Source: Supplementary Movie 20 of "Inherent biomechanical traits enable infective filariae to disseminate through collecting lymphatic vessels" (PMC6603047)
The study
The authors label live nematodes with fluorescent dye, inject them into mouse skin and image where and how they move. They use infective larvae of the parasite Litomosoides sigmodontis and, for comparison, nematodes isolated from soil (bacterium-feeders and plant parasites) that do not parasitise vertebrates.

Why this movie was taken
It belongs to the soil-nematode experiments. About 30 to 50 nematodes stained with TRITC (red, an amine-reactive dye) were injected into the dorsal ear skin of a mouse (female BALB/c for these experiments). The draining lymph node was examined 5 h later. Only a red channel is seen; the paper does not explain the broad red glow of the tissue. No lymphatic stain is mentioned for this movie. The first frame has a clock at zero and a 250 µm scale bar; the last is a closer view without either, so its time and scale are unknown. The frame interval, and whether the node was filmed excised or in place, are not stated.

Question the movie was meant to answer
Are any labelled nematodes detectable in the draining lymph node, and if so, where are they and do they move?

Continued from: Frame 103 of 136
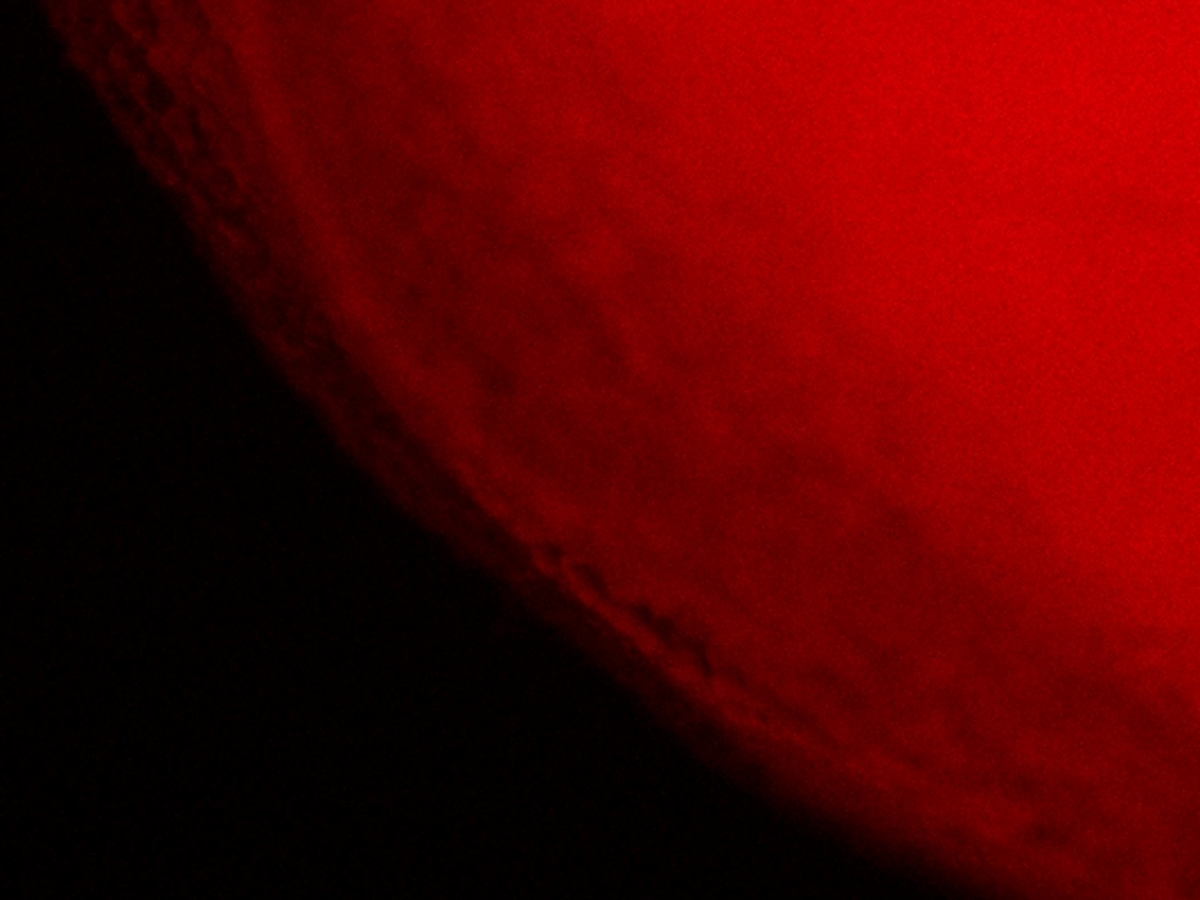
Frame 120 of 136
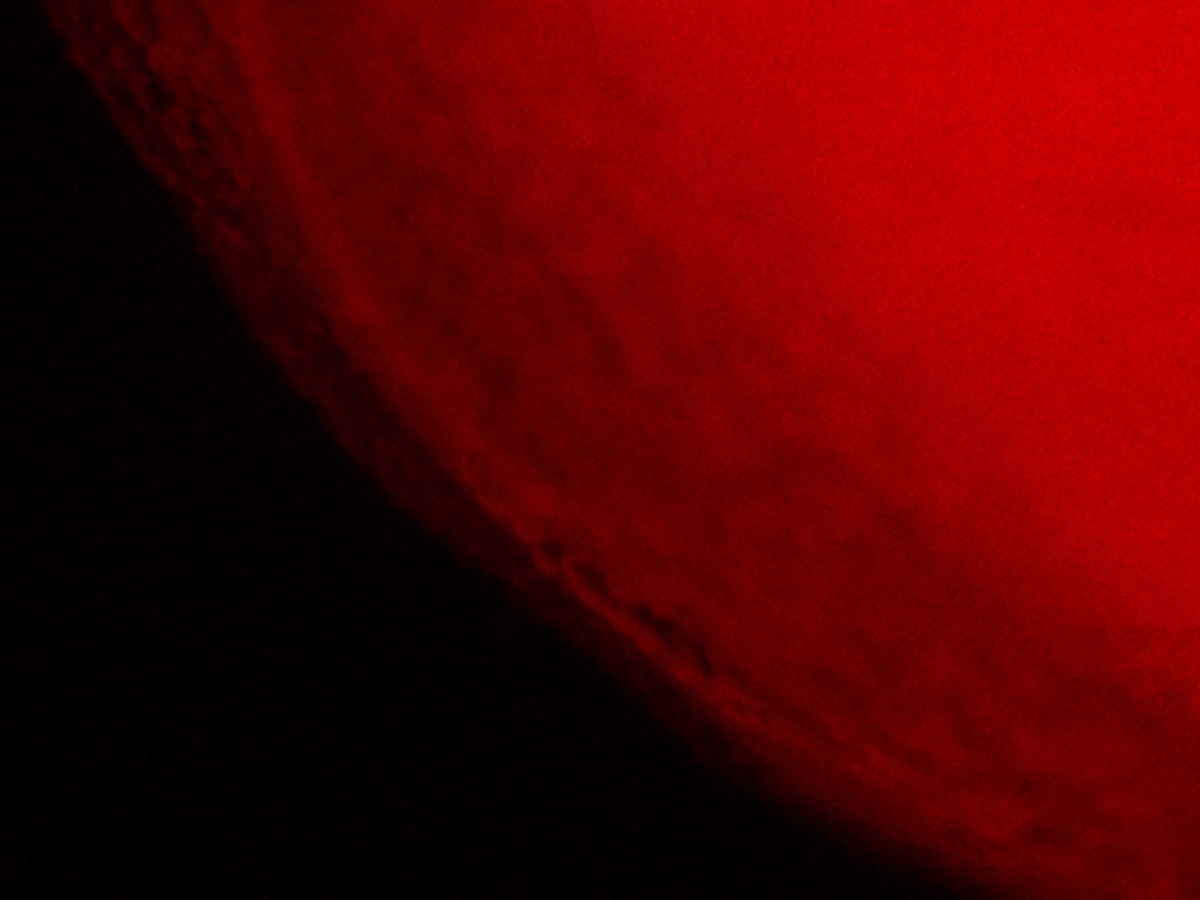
The probable nematode goes on bending in its pocket through the repeat of 11.7 to 17.6 s. Its two lobes part, fuse at about 15 to 16 s and part again, and the lobe nearer the margin flares at the end. They return to nearly the same places, so the body appears to be working against its surroundings without gaining ground. No track or gap opens behind it in the mottled zone, and the row of dark gaps along the thin line keeps its arrangement.

The bright interior keeps a gentle gradient and a faint darker streak that stays in place, so its signal is not saturated. A bright, shallow worm there should therefore have stood out, and none does; a deep one could still be lost in scattered light. In this field the only clear activity is at the margin, where a worm delivered by afferent lymph would first arrive.

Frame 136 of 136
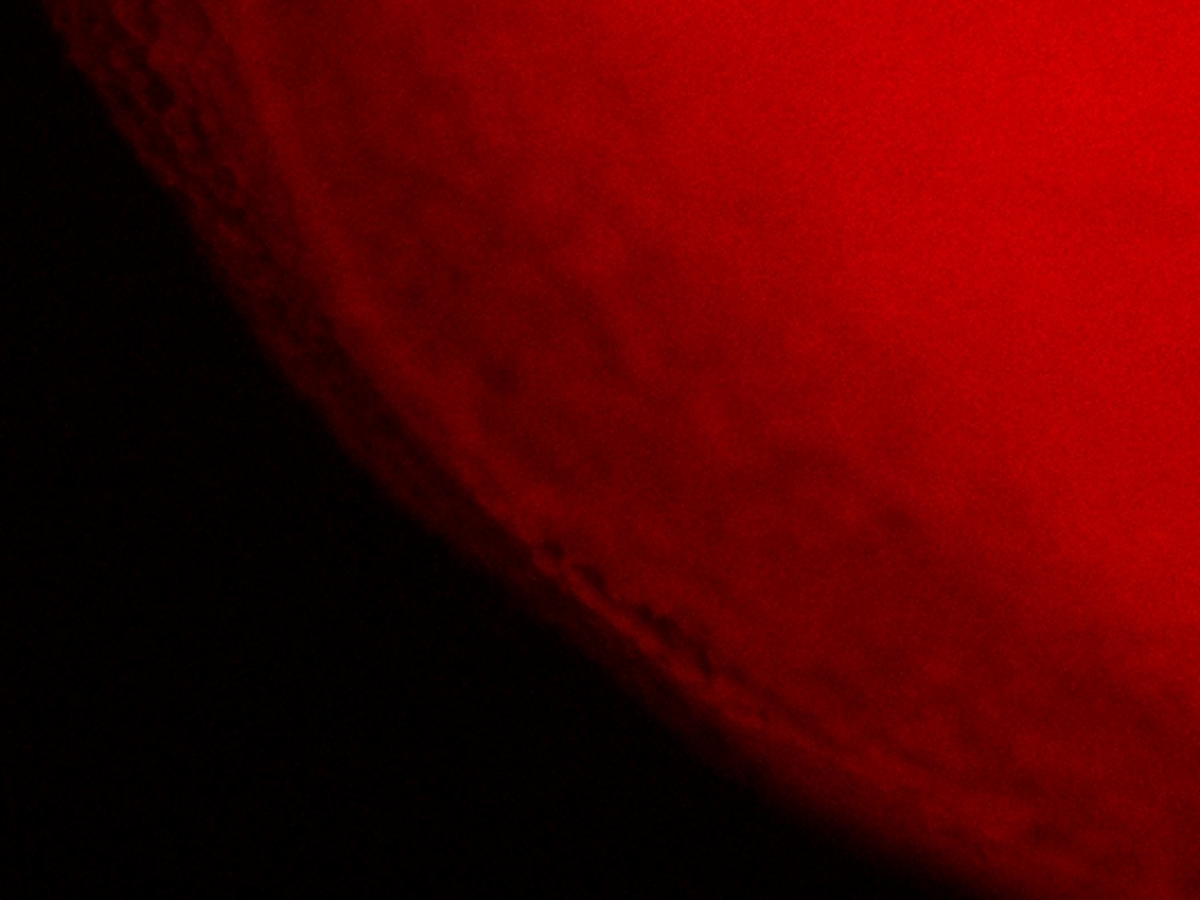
The probable nematode is still moving when the repeat ends, its lobe nearer the margin fading for about a second and then brightening again beside the second lobe. The thin line, the dark gaps and the mottled zone keep their arrangement to the last frame, and the slight further dimming fits bleaching. So the node holds, in all likelihood, one live labelled worm that bends in place just inside its margin, with no travel over 23 s.

This would mean that a nematode with no history of living in vertebrates can reach the draining node within 5 h and arrive alive. Its route is not seen: entry into a skin lymphatic followed by transport in lymph is the natural reading, and related work reports soil nematodes entering skin lymphatics [PMC6978462]. Whether it swam or was carried, and whether it sits in the sinus or deeper, remain open. One node cannot give the fraction that arrives, and the depths and far side may hold others.

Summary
In mammals generally, lymph from the skin drains through collecting vessels into a node's subcapsular sinus, then filters past macrophages and lymphocytes to the efferent vessels. A worm that entered a skin lymphatic could arrive by that route and might lodge in the sinus, which in mouse nodes is only about 14 µm high and crossed by closely spaced strands [PMC7048855].

Here the node, about 2 mm long and examined 5 h after injection, glows diffusely and stays still for 23.1 s, except at one clear place. Just inside the margin, on the side away from the strands, a blurred patch about 90 by 110 µm keeps changing shape: it shrinks, flares, spreads, and splits into two lobes about 60 µm apart that merge and part again. Neighbouring tissue does not follow, so a labelled nematode bending in place is the best explanation. From frame 69 the same 23 s is shown again, enlarged about 2.6 times around this stretch of margin. Even dimming of about 5 to 6% fits bleaching, and nothing shows lymph carrying dye. The strands may be vessels but show no transport.

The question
Yes, probably: one labelled nematode is detectable, at the node's margin, and it moves. It bends irregularly from 0 to 23.1 s (frames 1 to 68, repeated in 69 to 136), most strongly between about 7 and 11 s, without leaving its spot. The identification rests on local, irregular shape change, because the body is too blurred to trace or measure. The margin position fits the subcapsular sinus, where related work found stained filarial larvae [PMC6978462], but depth is not shown. Nor are the route, the number of worms deeper or on the far side, or the fraction that arrives. The speck outside the node is too short to identify as a nematode.

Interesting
1. A probable soil nematode is still bending in the node 5 h after injection (frames 1 to 68), so reaching a node alive may not require a parasite's specialisation. It gains no ground, as if lodged. Confidence is fairly high that something moves there by itself and moderate that it is one worm. Optical sections stained for collagen IV and LYVE-1 would confirm the worm and show whether it lies in the sinus.

2. About 0.8 mm along the same margin, two weaker spots brighten by about 5% over the first 3 s and flicker slightly afterwards (frames 1 to 17). They might be a second, deeper worm. Confidence is low. Longer recording focused at several depths would test this.

3. The node glows throughout, and two inner regions are brighter but do not move (frames 1 to 68). Autofluorescence of a thick node, reported in related work [PMC6978462], is the likeliest source; dye shed by worms could add to it. Compare nodes after stained worms, unstained worms or worm-free wash fluid.

